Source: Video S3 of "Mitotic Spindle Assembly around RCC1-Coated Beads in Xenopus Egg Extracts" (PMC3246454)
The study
The authors couple chosen proteins to single porous glass beads, 10 µm in diameter, as stand-ins for chromosomes. They place the beads in metaphase-arrested cytoplasmic extract of Xenopus laevis eggs and test what each protein contributes to microtubule organisation. There are no cells in the film.

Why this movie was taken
It tests adding a motor to the bead. Both panels show the same treatment: a bead coated with RCC1 (the exchange factor that loads the small GTPase Ran with GTP) and the motor domain of conventional kinesin-1 (amino acids 1–560), a motor that walks towards microtubule plus ends, at a 1:1 protein ratio. Extra wild-type Ran (8–10 µM) was added. Red is rhodamine-labelled tubulin (microtubules); green is the bead, labelled with Alexa Fluor 488 streptavidin. Live wide-field fluorescence; two separate examples side by side over the same interval. The printed clock runs from 0 to 37 min, about 30 s per frame if evenly spaced. Reactions had usually been on the slide for 30–60 min before viewing. There is no visible scale bar; the bead gives the scale.

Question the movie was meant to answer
How do the microtubule structure and the bead behave over time when the bead carries kinesin-1 motor as well as RCC1?

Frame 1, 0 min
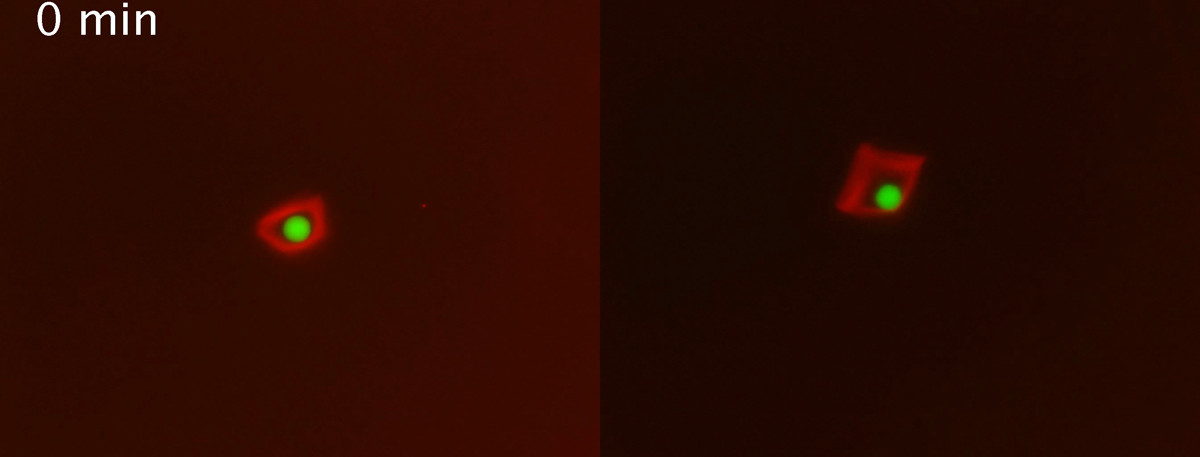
Each bead stands in for a chromosome carrying just two added activities. RCC1 loads Ran with GTP, and in egg extract Ran-GTP is known to release assembly factors such as TPX2 from importins, promoting microtubule nucleation and stabilisation nearby. Without centrosomes, extract motors, notably dynein and the kinesin-5 Eg5, normally slide and cluster these microtubules into a spindle with focused minus-end poles. Bead-bound kinesin-1 should walk toward plus ends, or, seen from the bead, push microtubules away minus end first. The test is whether that force changes how the array is organised and where the bead sits in it.

Assembly is already well advanced, as expected if these reactions had the usual 30–60 min on the slide. Rhodamine-tubulin shows dense bundles closed around each bead, with little polymer elsewhere, consistent with assembly localised by RCC1. Neither array is a simple bipolar spindle: the left one, about 25 µm long, encloses its bead with roughly three corners, and the right one has four, with its bead near one side. The corners are probably focused minus ends, but polarity is not labelled. A dim gap separates much of the bundle from the bead. It is not a sign of kinesin pushing by itself, because a spindle around an RCC1-only bead in a companion movie also has dim pockets beside the bead. What sets these arrays apart is the extra corners, since that spindle tapers to two poles.

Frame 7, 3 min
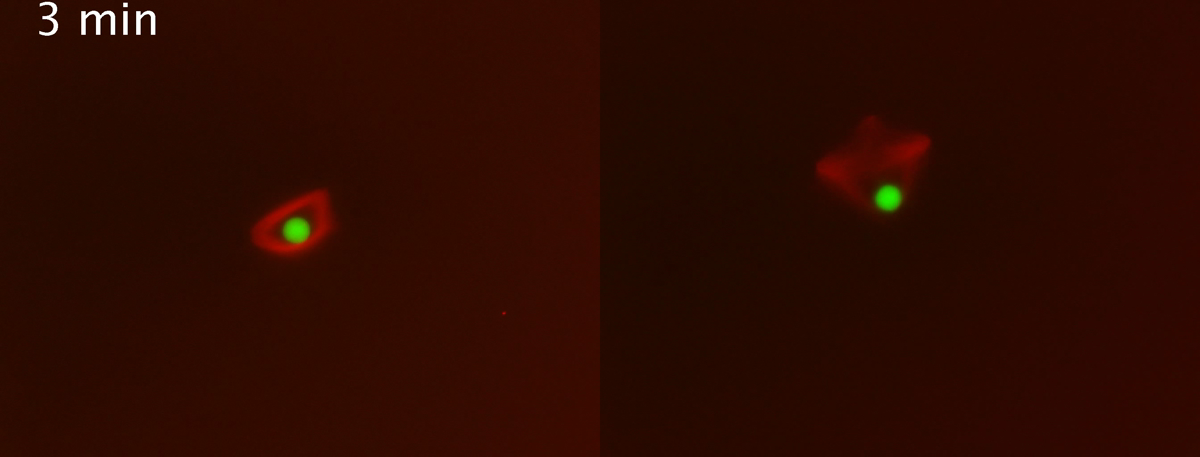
The right array is now moving off its bead while the bead stays put. All three visible corners shift away from it, the left one furthest, by roughly 17 µm in 3 min. The bundle beside the bead thins until only faint strands connect, and polymer gathers in two tapered side corners joined across the array, while the third dims. If the corners are minus-end foci, this is what bead-bound kinesin-1 should do: step toward plus ends and push poles outward. The rate, about 0.1 µm/s, is well below unloaded kinesin-1 (around 0.5–0.8 µm/s elsewhere), plausibly because motors pull against a cross-linked network. Unequal corner movement argues against simple drift, though extract motors sliding bundles could contribute. Some of the dimming may be defocus rather than depolymerisation.

The left array still encloses its bead but lengthens by about 5 µm along one axis. Surrounding bundles probably balance the forces there, whereas the right bead began off-centre, leaving pushing unopposed.

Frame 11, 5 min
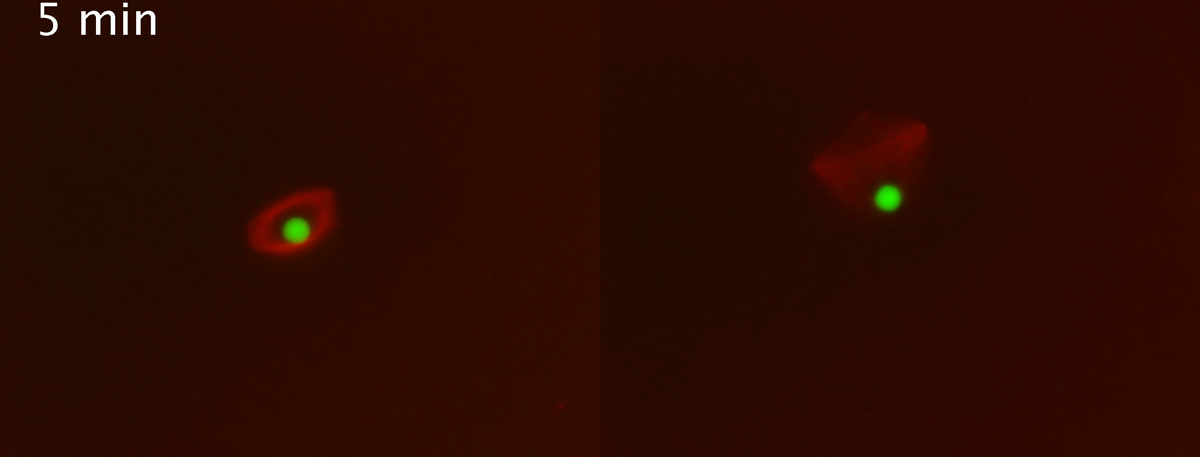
The left array is resolving into a two-ended, spindle-like structure. Its third corner has rounded off, and bundles now curve around both sides of the bead between two opposite tips, which have moved apart by roughly another 5 µm. Extract motors such as dynein may have drawn the extra focus into a neighbouring one while sliding, by bead-bound kinesin, Eg5 or both, lengthened the array. Bundles still flank the bead, consistent with pushing balanced across it.

The right array is becoming bipolar too, but with its bead left outside the main bundle. Its third corner has faded into haze, and a faint band now joins the two sharper tips, with only dim polymer fanning toward the bead. Separation has slowed: the tip nearer the bead moved about 5 µm in two minutes, the other hardly at all. Probably fewer microtubules still touch the bead, giving kinesin less to push on. Dimming could reflect spreading, polymer loss, bleaching or defocus.

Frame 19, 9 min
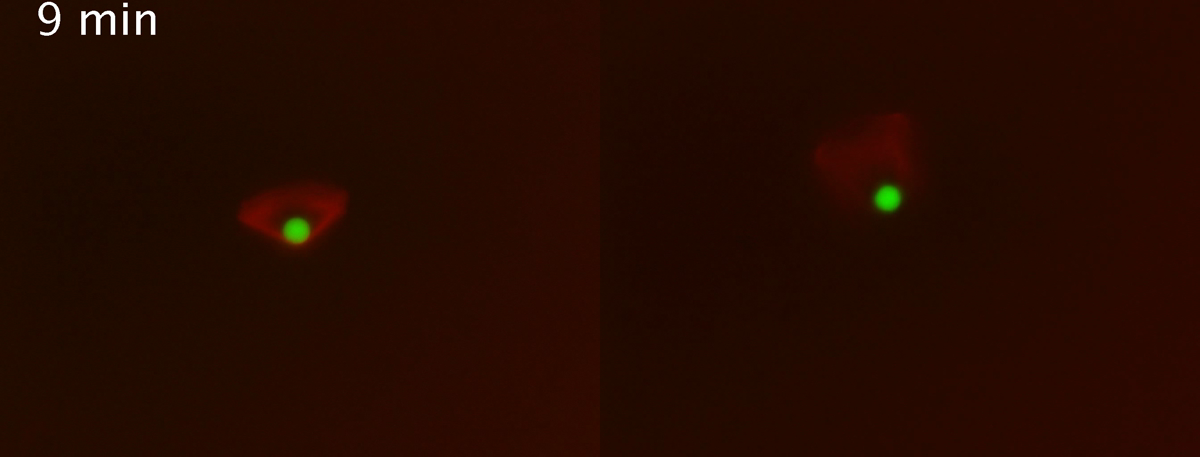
The left array is now losing the balance that kept its bead central. The tips move only another 4 µm or so apart, but the array as a whole shifts sideways off the stationary bead, its left tip by about 11 µm. The bundle on the trailing side bends into a shallow V pressed against the bead, while the opposite bundle broadens. Bead-bound kinesin-1 probably engages this near bundle and pushes both minus-end foci away, so any offset feeds itself: closer microtubules meet more motors. The balanced pushing proposed earlier was, at best, temporary.

The right array no longer supports my reading of it becoming bipolar. Its tips draw about 8 µm closer and its joining band blurs, yet each tip stays roughly 30 µm from the bead. A fixed radius would fit kinesin holding plus ends at the bead while dynein-like clustering pulls the minus-end foci together, a step toward one pole, although polarity is unlabelled. Its continued dimming remains ambiguous between polymer loss, bleaching and defocus.

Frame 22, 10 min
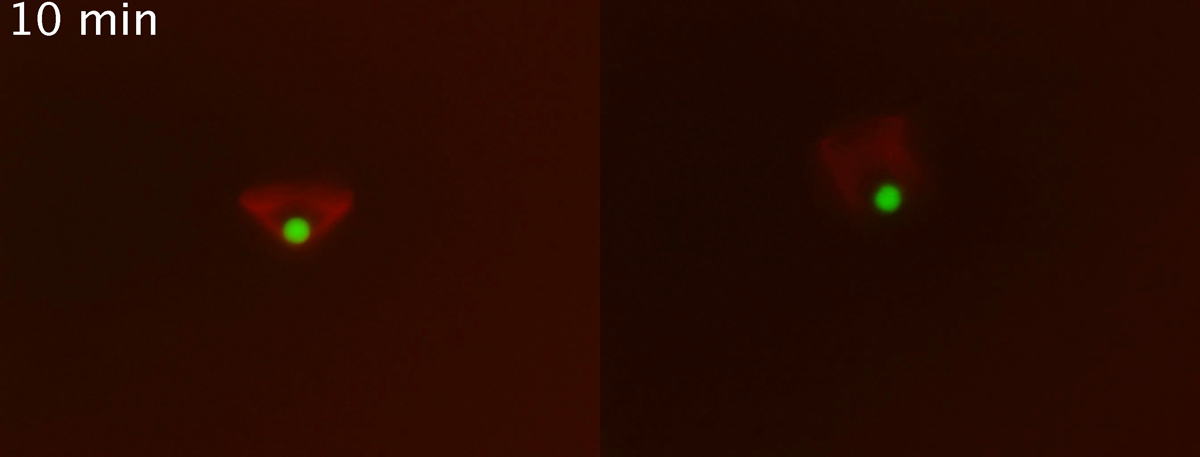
The left array is now folding its two arms away from one side of the bead instead of lengthening. Its left tip swings about 6 µm outward, fastest early in the interval, while the tips stay about 42 µm apart and gain only 1–2 µm from the bead. The array becomes nearly symmetric, with the bead at the point of a V whose angle narrows from roughly 130° to 120°. Kinesin is probably holding plus ends near the bead surface, so the arms pivot there as cross-links and minus-end-directed motors draw their outer ends together. The bundle wrapping the bead's far side fades, perhaps because its microtubules have been pushed through toward the tips, though loss of polymer would look similar.

The right array, apparently further along the same route, strengthens the fixed-radius reading: its blurred tips close by very roughly another 8 µm yet remain about 30 µm from the bead. Shared behaviour from different starting shapes suggests that one-sided, probably monopolar arrangements are favoured.

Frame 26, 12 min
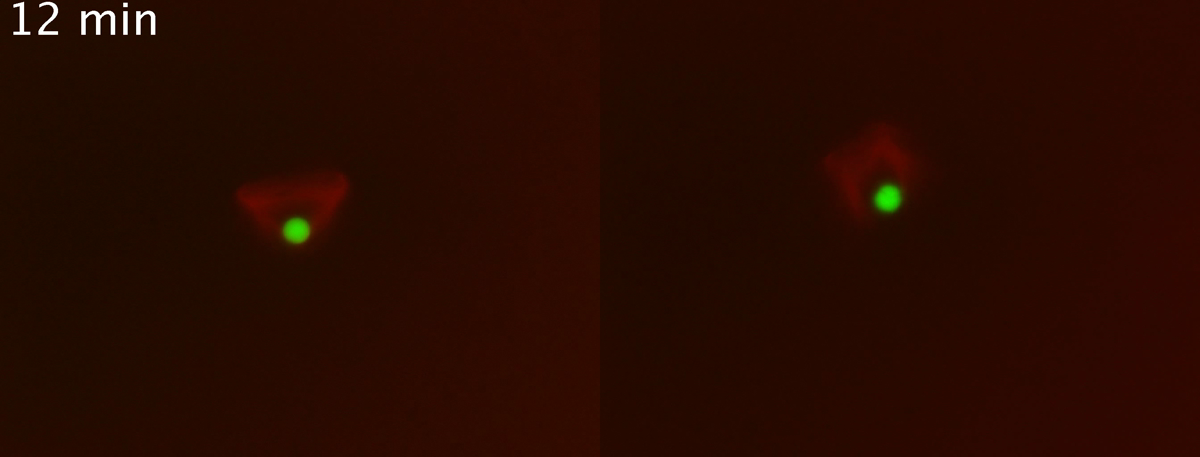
The left array keeps folding into a one-sided fan, now unevenly. Over two minutes its right arm swings steadily about 6 µm away from the bead's original equator while the left moves only 2–3 µm, narrowing the V from roughly 120° to just over 100°. Both tips gain about 2 µm from the bead but remain about 41–42 µm apart, so outward pushing, probably by kinesin on plus ends, accounts for part of the change, with pivoting at the bead for the rest. The linking bundle between the tips probably acts as a strut or tether, and minus-end clustering has not yet closed their gap. The bead stays put.

The right array weakens my fixed-radius reading: its tips fall from about 31 to 27 µm from the bead while their angle barely changes. The whole array turns roughly 10° around the bead, and clearer bundles now flank it. Tilting into the focal plane or microtubule remodelling could explain this; convergence toward one pole is less certain here.

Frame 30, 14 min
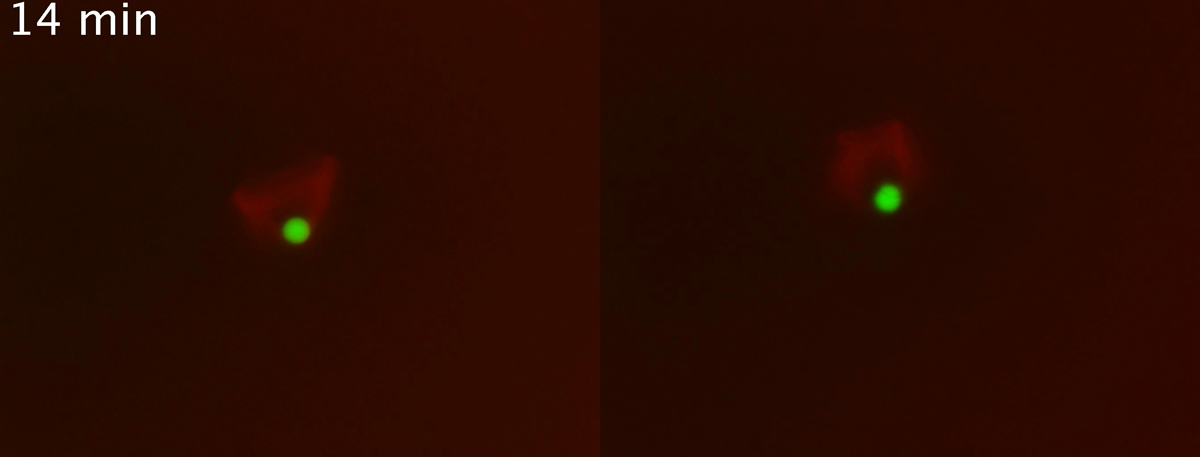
Both arrays are becoming more one-sided fans, with their outer foci drawing round toward one another while the beads stay put. In the left array the right arm does nearly all the work: its tip travels about 9 µm over two minutes, steadily, and its distance from the bead grows from roughly 26 to 30 µm. The left tip moves only about 1 µm. The V closes to about 90°, yet the tips remain about 40 µm apart, so pivoting is offset by outward extension. Bead-bound kinesin-1 is probably still pushing this arm outward, although polymer growth could also lengthen it. The linking bundle still behaves like a strut.

The right array partly restores the convergence reading. Its two clearest corners close from roughly 24 to 20 µm and stay about 28 µm from the bead, while the bundle trailing past the bead's flank fades. Minus-end clustering by dynein would fit, but the array also turns around the bead, and defocus could mimic the fading.

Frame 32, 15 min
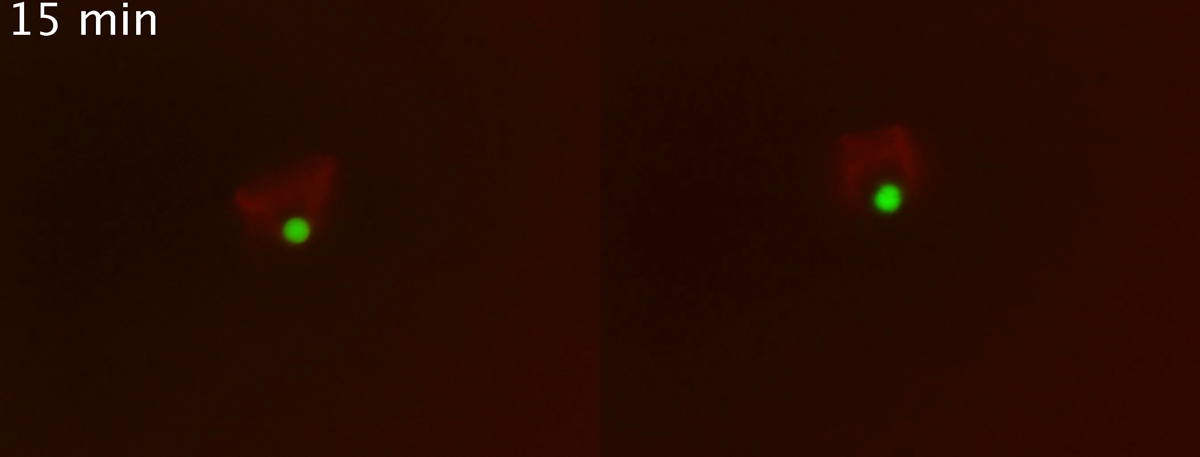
The left array has nearly stopped folding. Its tips move no more than about 1 µm, stay roughly 40 µm apart, and the V remains close to 90°, although the right arm had been swinging at about 4–5 µm/min until now. Outward pushing by bead-bound kinesin-1 and inward pull from minus-end clustering may be close to balanced, with the linking bundle resisting further closure, but about a minute is too short to call this a steady state. Its slight dimming comes with a dimmer background, so it is not good evidence for polymer loss.

The right array does not continue the convergence I inferred at 14 min. Its right corner shifts about 2–3 µm, mainly early, and the gap between the corners widens slightly, to about 23 µm, at roughly 27–28 µm from the bead. Polymer now forms a more even arch, with an arm descending toward each side of the bead. Small rotation or tilt of a linked array, or remodelling of its bundles, would explain this better than two poles fusing.

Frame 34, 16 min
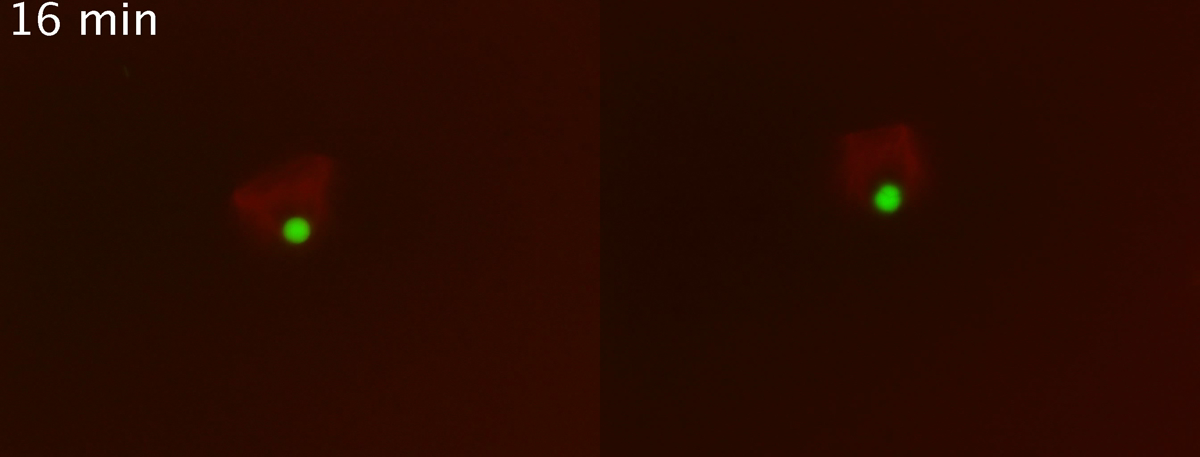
The left array holds its shape for a second minute, which makes a near balance between outward pushing by bead-bound kinesin-1 and inward clustering more plausible, though still not proven. Its tips stay about 40 µm apart and move no more than roughly 1 µm, and the V remains near 90°. Its bundles may still be rearranging: the right tip looks blunter, and the polymer now outlines a dim space beside the bead, with faint arms reaching both flanks much as in the right array. Kinesin clearing microtubules from the bead's near surface could produce that space, but a small tilt or focus change could too.

The right array keeps its corners about 23 µm apart and 28 µm from the bead, while both shift about 1–2 µm in the same rotational sense, mostly late. This weakly favours a linked array turning slightly around its bead over continued pole fusion. Both beads stay put.

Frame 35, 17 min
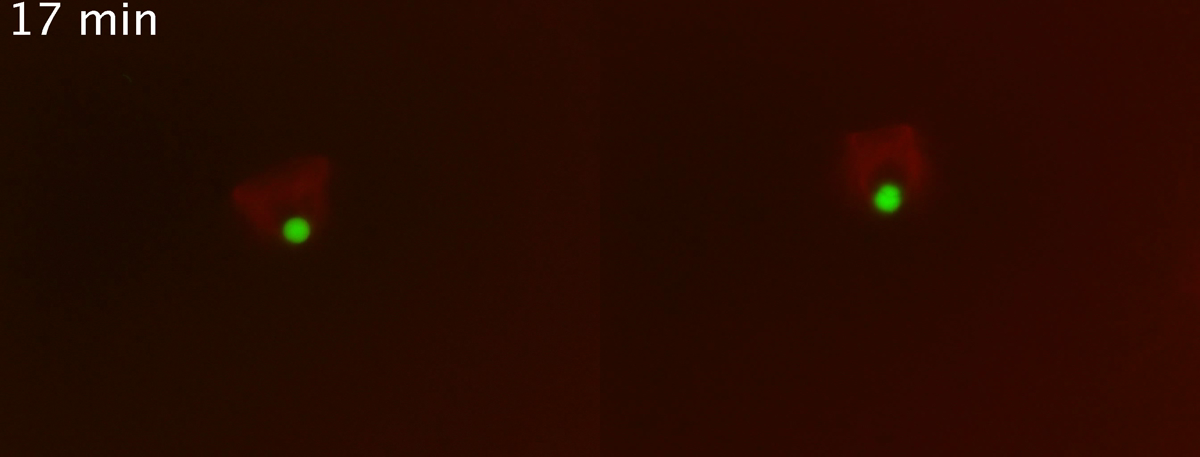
The left array probably resumes slow folding after its pause, so the force balance suggested at 15–16 min looks less like a fixed endpoint. Both tips edge toward each other by about 1–2 µm, bringing their separation to roughly 37–38 µm and the V to just over 80°, while each stays about 28–30 µm from the bead. Little net outward movement with slight closure would fit arms pivoting around kinesin-held plus ends as minus-end clustering draws their outer ends together, but the change is near the limit set by the blurred tips.

The right array keeps its corners about 24 µm apart, and both shift another 1–2 µm in the same rotational sense, supporting a linked array turning around its bead rather than poles fusing. Its two arms still reach the bead's flanks around a dim space, so the microtubules remain one-sided and apparently attached. Kinesin clearing that space remains possible, though focus could contribute.

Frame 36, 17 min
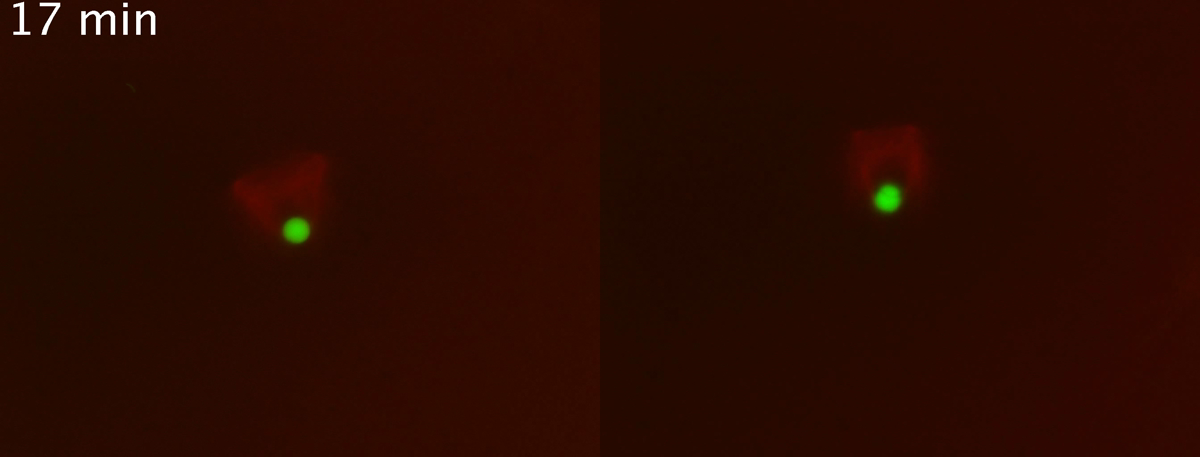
The left array is still folding slowly, which strengthens the case that the 15–16 min balance was a pause. Both tips move inward again by about 2 µm, narrowing their gap to roughly 35 µm and the V to the low-to-mid 70s of degrees. Each tip remains about 28–30 µm from the bead. This is still a small change on blurred tips, but it continues in the same direction, as expected if minus-end clustering, probably by dynein, closes the arms while bead-bound kinesin-1 keeps the foci at a distance. The linking bundle now seems to yield rather than act as a rigid strut.

The right array turns as a unit: both corners move about 2–3 µm in the same sense, roughly 6° around a stationary bead, yet stay about 23 µm apart. Its two arms still flank the bead, so attachment probably shifts around the surface, perhaps through unequal kinesin pushing on the two sides, though extract flow could also turn it.

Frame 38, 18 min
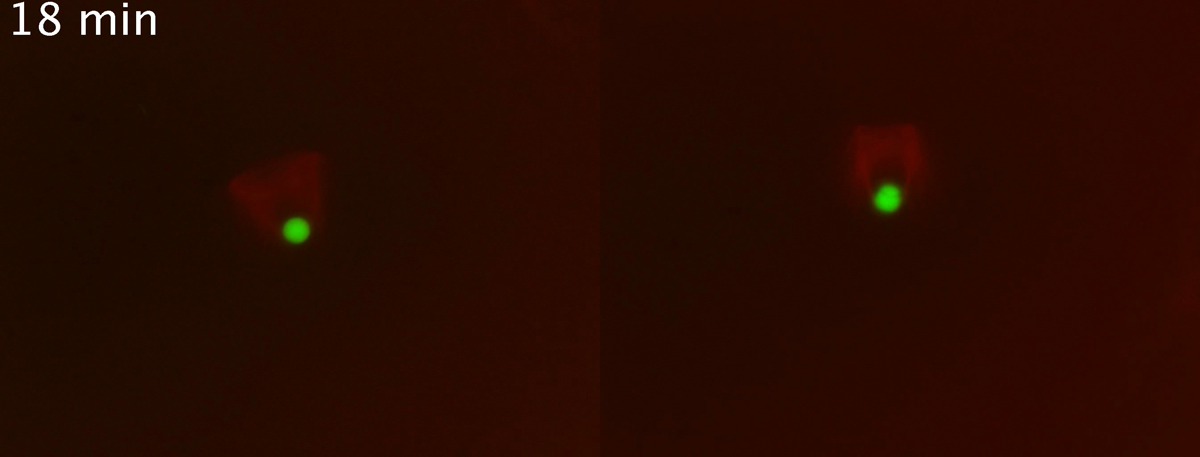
The left array has stopped closing and now turns slightly around its bead, as the right array did in the previous interval. Both tips shift about 2 µm in the same sense, mostly early, but stay roughly 35–36 µm apart and 28–30 µm from the bead, with the V still in the low-to-mid 70s of degrees. The linking bundle therefore still resists closure, and the yielding I inferred at 17 min is not sustained. Unequal bead-bound kinesin-1 pushing on the two arms could turn a cross-linked network this way, but the movement is small enough for tilt or flow to explain it.

The right array's turning largely stalls: its left corner shifts only about 2 µm and the other hardly moves, leaving them about 22 µm apart. Its two arms now flank the bead nearly symmetrically around a dim space. More even kinesin pushing on the two sides would fit this pause. Both beads remain outside their main bundles, on one side, with microtubules still reaching their flanks.

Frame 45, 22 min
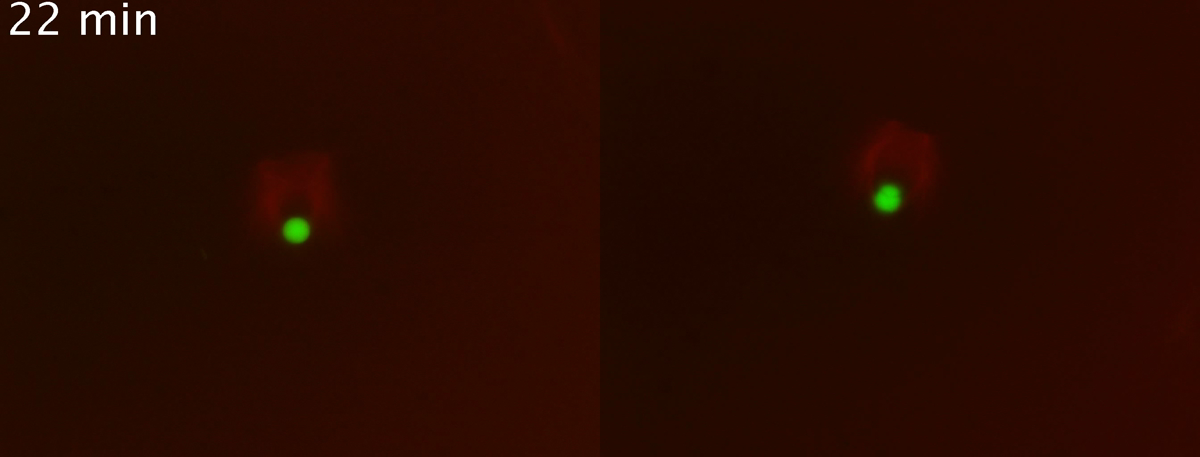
Both arrays resume folding toward a single outer focus, so the stalls at 15–18 min look like pauses rather than endpoints, and the linking bundles slow closure without blocking it. In the left array the left tip swings about 14 µm, mostly after 20 min, while the right moves about 4 µm in the same sense. The tip gap shrinks from roughly 36 to 27 µm and the V from about 74° to the low 50s, yet both tips stay about 29–31 µm from the bead. This revives the fixed-radius reading: bead-bound kinesin-1 probably holds plus ends near the bead and its minus-end foci away, while dynein-like clustering draws the foci together.

The right array does the same from a more advanced stage, its corners closing from about 21 to 16 µm at an unchanged distance while it turns about 20° around the bead. Tilt could foreshorten the gap, but closure in both arrays makes real convergence more likely. The left array now resembles the right at 18 min, two arms flanking a dim space, which suggests a shared path toward monopolarity.

